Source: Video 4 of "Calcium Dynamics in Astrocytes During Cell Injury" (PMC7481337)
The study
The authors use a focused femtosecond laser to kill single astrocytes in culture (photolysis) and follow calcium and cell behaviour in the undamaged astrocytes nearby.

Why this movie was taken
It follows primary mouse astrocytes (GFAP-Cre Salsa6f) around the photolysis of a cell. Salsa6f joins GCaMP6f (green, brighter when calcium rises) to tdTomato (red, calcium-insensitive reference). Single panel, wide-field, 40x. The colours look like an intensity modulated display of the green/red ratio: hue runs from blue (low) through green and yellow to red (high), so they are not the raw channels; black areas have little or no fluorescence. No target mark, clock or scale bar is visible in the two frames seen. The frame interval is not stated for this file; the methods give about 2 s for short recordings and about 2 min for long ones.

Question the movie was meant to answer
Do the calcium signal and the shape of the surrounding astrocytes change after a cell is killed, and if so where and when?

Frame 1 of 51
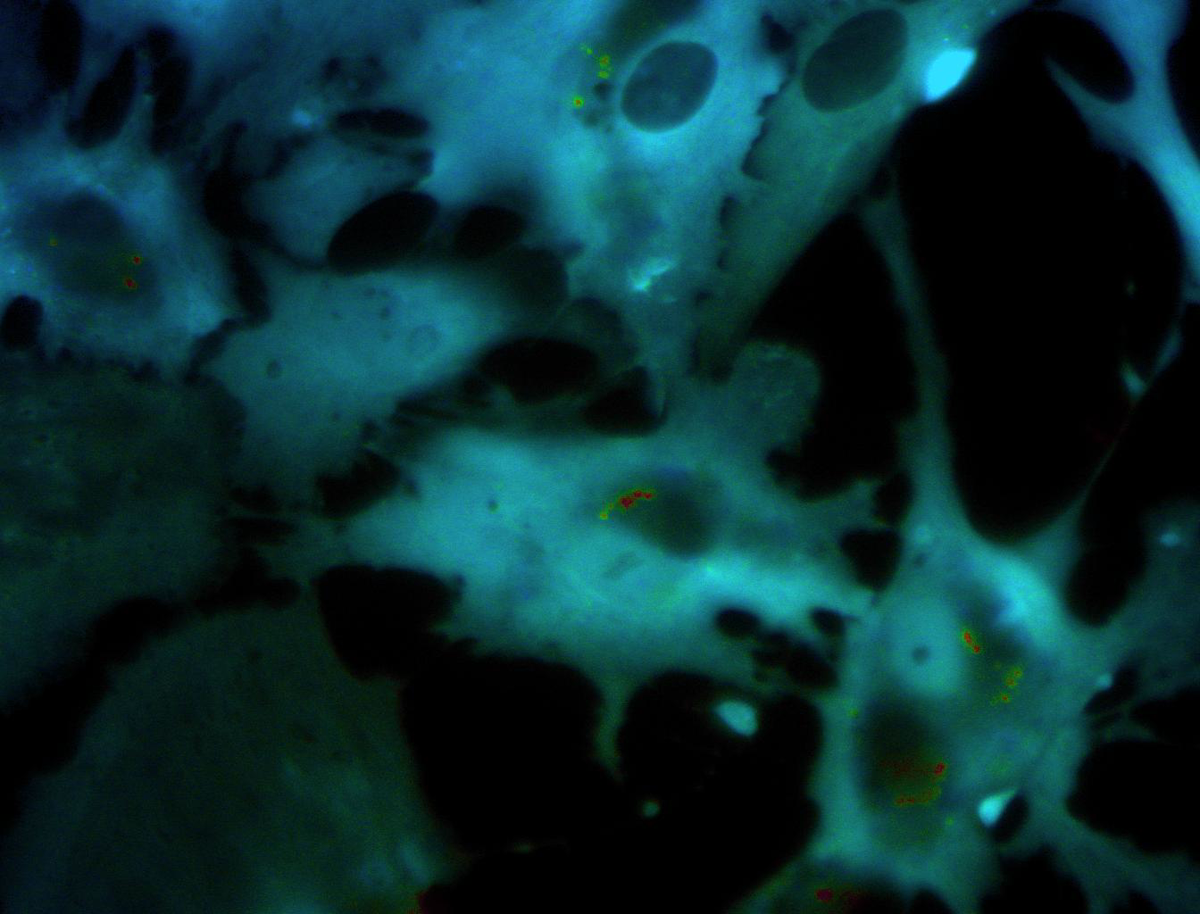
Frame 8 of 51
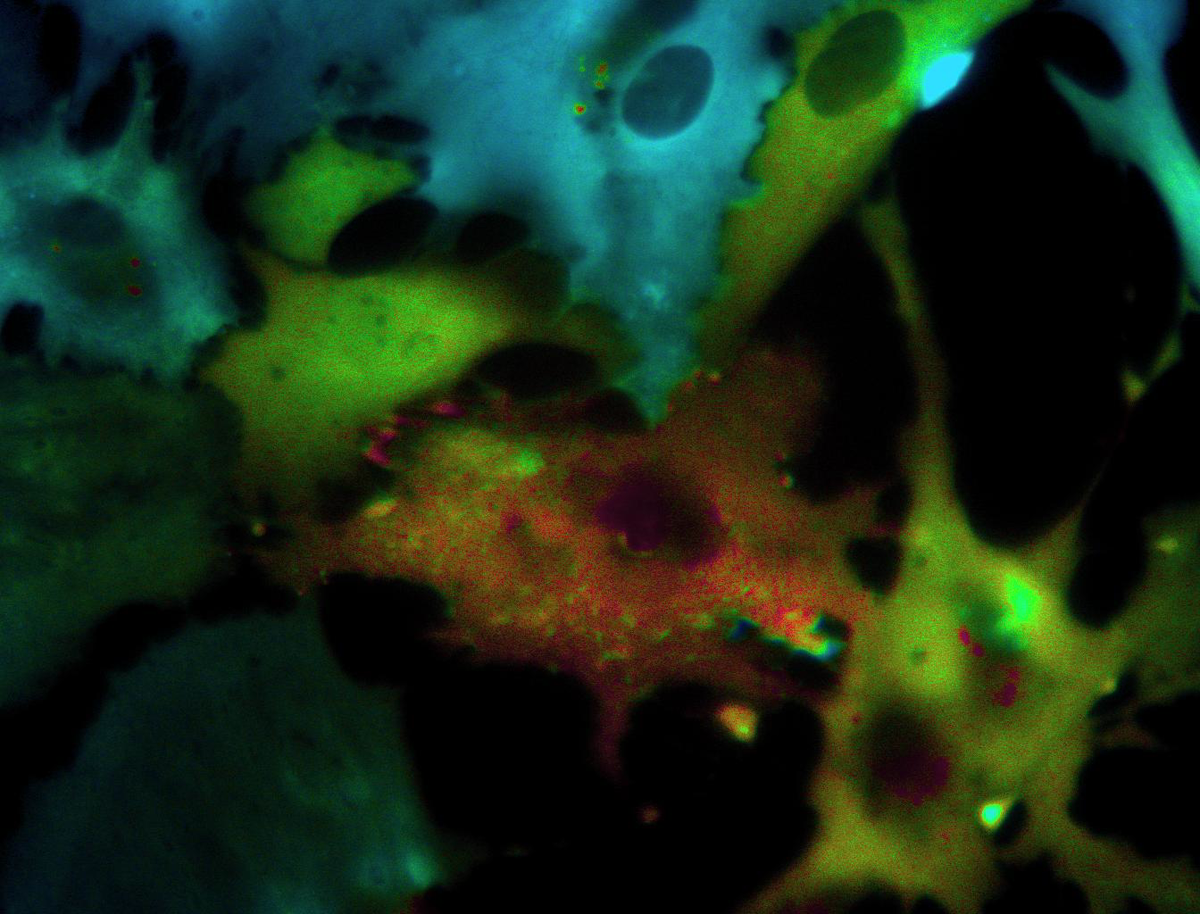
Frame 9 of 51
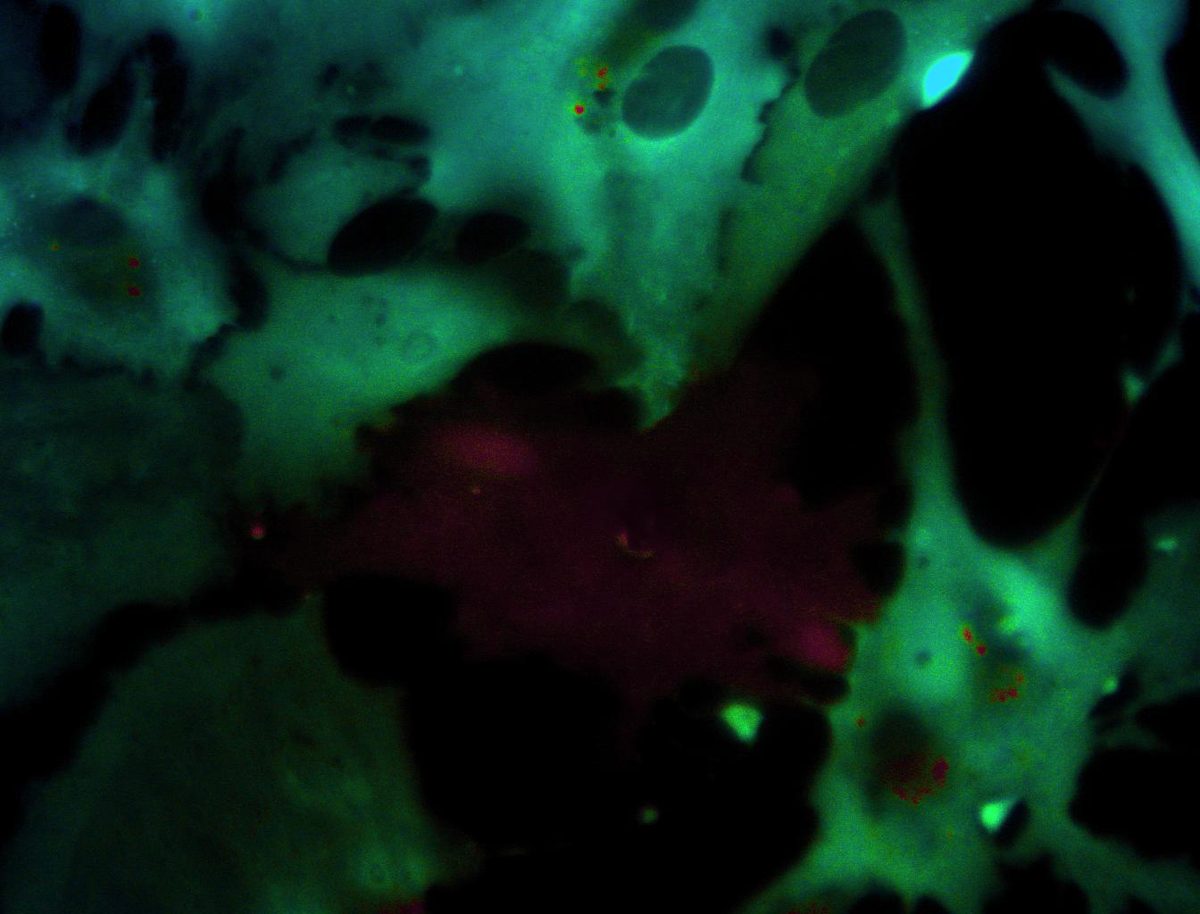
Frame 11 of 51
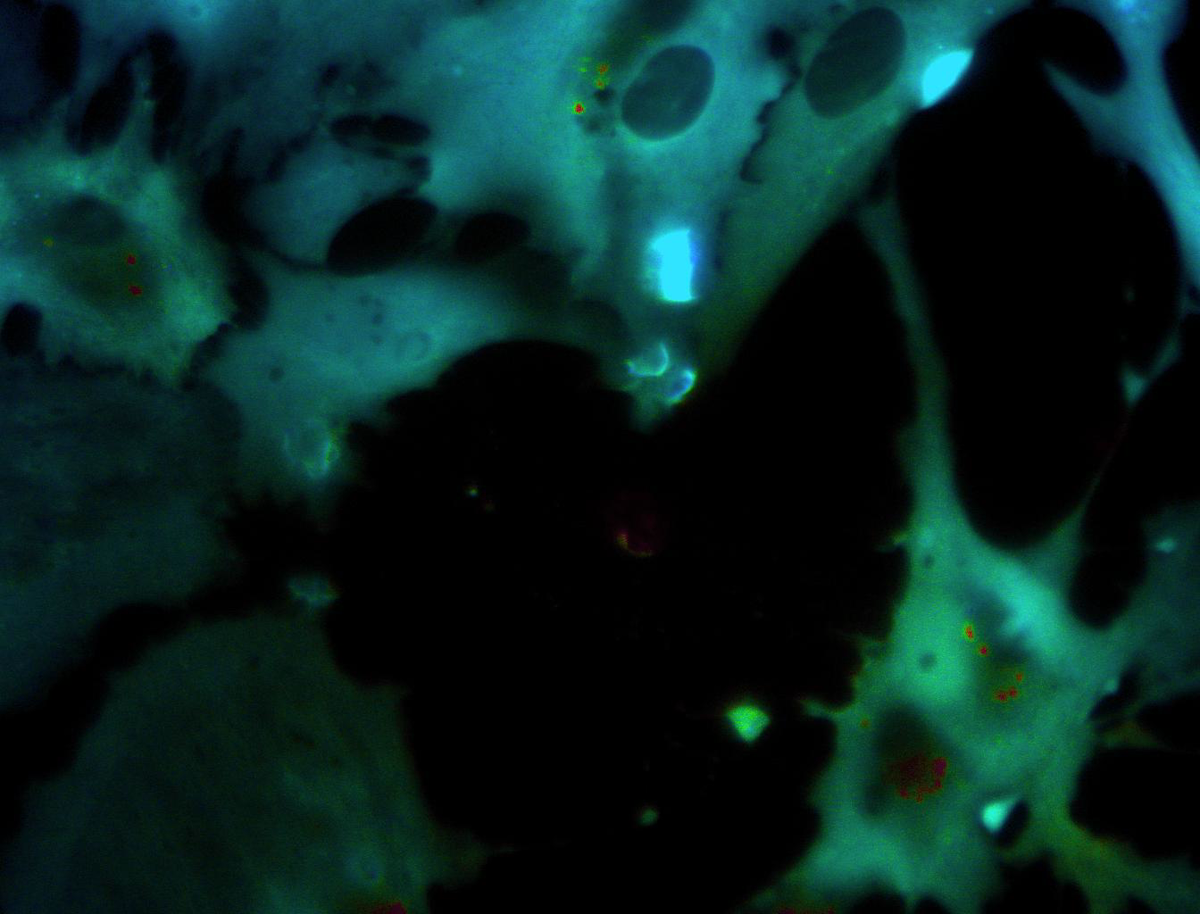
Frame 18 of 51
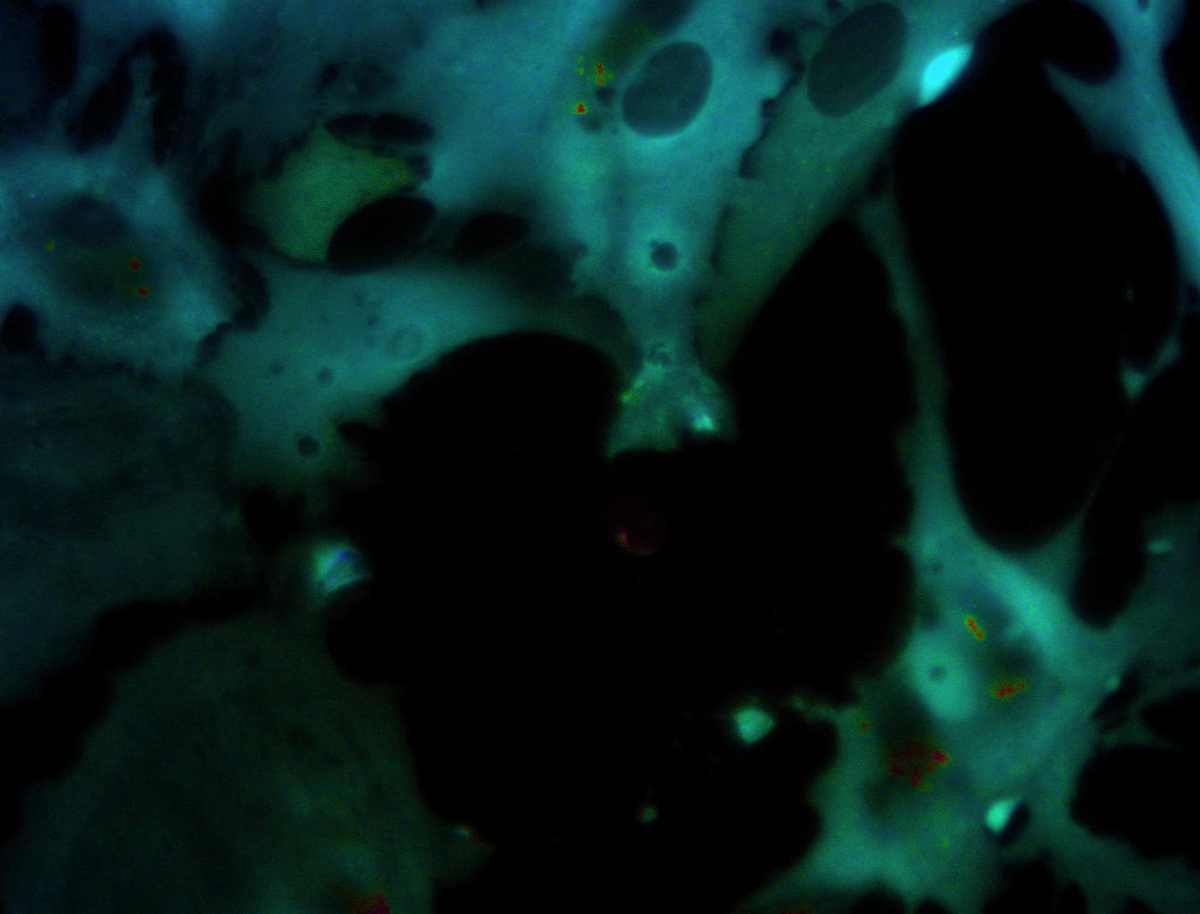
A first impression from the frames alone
Ruffling is strongest in neighbours without a frame-8 calcium peak and weakest in some that peaked. Seen: at frame 8 the right-hand, elongated and left flanking astrocytes go clearly high, while the large astrocyte above stays low and the lower-left one is at baseline (earlier notes put its rise at frame 7). From frame 11 the large astrocyte throws up the biggest ruffles and spreads most, and the lower-left one forms a broad ruffle. The left flanking cell ruffles modestly; the elongated and right-hand cells show no comparable early ruffle. Inference: a large calcium peak may not be needed for ruffling and might even suppress it locally, with lost contact, a soluble ligand or membrane tension as the trigger. Only five cells are compared, and a peak between frames could be missed.

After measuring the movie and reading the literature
Ruffling astrocyte lacked a sampled calcium rise
After one astrocyte was killed, the one neighbour of five that ruffled and spread most was not calcium-high in the first image afterwards, but that image came 1 to 2.5 minutes late and a calcium-high neighbour also ruffled strongly, so the movie does not show that calcium and ruffling oppose each other.

The tests this claim most needs, fast imaging of this kill, calcium or purinergic block and many injuries, cannot be run on these files. The one that could, ranking five neighbours, did not support it.

When an astrocyte is killed by laser, its neighbours usually show a brief calcium rise, then ruffle toward the corpse and swallow material. The first reader proposed that the two may be independent, or even opposed, cell by cell.

The calcium part holds. In the first image after the kill (frame 8) the left flanking, elongated and right astrocytes shift strongly, by 0.23-0.26 in hue. The large upper astrocyte moves by 0.015 in the body and 0.04 near the tip, no more than the field-wide wobble, and the lower-left cell is at baseline after a small rise at frame 7. Fig. 7 shows the same split for the large cell.

The ruffling part holds partly. The large astrocyte ruffles and spreads most, starting at frame 10 rather than 11. Second in the early window is the left flank, a calcium-high cell: 2,968 brightened pixels at frame 12, against 4,050 in the large cell's dorsal patch and at most 1,384 in the lower-left cell by frame 16. It leaves a round vesicle, as the large cell does. The elongated and right cells lack a broad early ruffle. So 2 of 2 non-high and 1 of 3 high cells ruffle early, a split expected 3 times in 10 by chance. Brightness mixes calcium, probe and thickness, and one control window rose to 2,586, so areas are rough.

Nor can the movie say that the large cell had no peak. The figures label the first post-kill image 1 min or 2.5 min; mean half-decay in attached cells is 29 s. In a 2 s recording 21% of responding areas were under a quarter of peak by 60 s, though 79% were not. The large cell's response, if any, was smaller or shorter than that of three neighbours.

No other movie settles it: 0 of 4 opened could be scored. In file Video_5 the frame-8 dimming of the ring-forming cell is no larger than field-wide dips elsewhere.

The paper shows this field in Figs 7, 8, 9 and S1 without pairing calcium and ruffling per cell in the text read. Earlier work reports that only some neighbours engulf and that contact matters; later work blocks the transient. Figs 10, 12 and Image_2 remain unopened. Seen: unequal calcium at one late sample and unequal ruffling. Untested: any cause. Separability is about 15% likely; suppression about 3%.

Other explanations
1. A large calcium transient is not needed for ruffling (about 15%). For: 2 of 2 non-high neighbours ruffle, and the large cell shows no resolvable rise in the movie or in both ratio rows of Fig. 7. Against: a missed or local rise is not excluded; the lower-left cell did rise slightly at frame 7.
2. A large peak suppresses ruffling (about 3%). For: 2 of 3 calcium-high cells lack a broad early ruffle. Against: the third, left flank, out-ruffles the non-high lower-left cell early.
3. The low frame-8 value is a display artefact (about 5%). For: field-wide hue wobble; Fig. 7's 'G/R' panel darkens in the cells the IMD panel shows rising, so its polarity looks inverted (inference). Against: neighbours in the same frame shift by 0.23-0.26, and both displays agree about which cells changed.
4. Ruffle brightness is partly thickness rather than calcium: likely contributes (bright patches not clearly at higher hue); compatible with any of the above.

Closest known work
Nearest: PMC7481337 (source, opened): same field and events, in Figs 7-9 and S1. Left as new: only the pairing of peak and ruffle in five cells of one movie.
PMC5927416 (opened at passages): neighbours of laser-killed astrocytes ruffle, form vesicles and engulf, 104/239 (44%) engulfing; cells without membrane contact in the cluster form no vesicles. Same ruffling and variability; no calcium pairing in the passages read.
PMC9364045 (opened at passages): the photolysis transient is blocked by BAPTA and thapsigargin, and by apyrase or 2-APB except in a few adjacent cells; amplitude does not correlate with distance. No ruffling readout in the passages read.
PMC4823870 (abstract only): in macrophages stimulus-induced macropinocytosis is not calcium dependent, constitutive is. Same idea, different cell.
PMC9012786 (abstract only): a Piezo1 agonist inhibits EGF-induced macropinocytosis and ruffles; different cell and trigger.

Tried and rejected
Ranking ruffles by frame-8 calcium: broken by the left flank. Delayed peak in the large cell at frame 9: rejected, shift shared by nearly all cells. Lower-left ruffle belonging to the dim left cell that did rise: rejected by high-gain views. Replication in file Video_5: not separable from field-wide dips; a first region set was misplaced and replaced. File Video_3: its largest brightness jump is a blurred frame, apparently focus, so decay values were discarded. File Video_7: colour bar range changes mid-movie, not used.

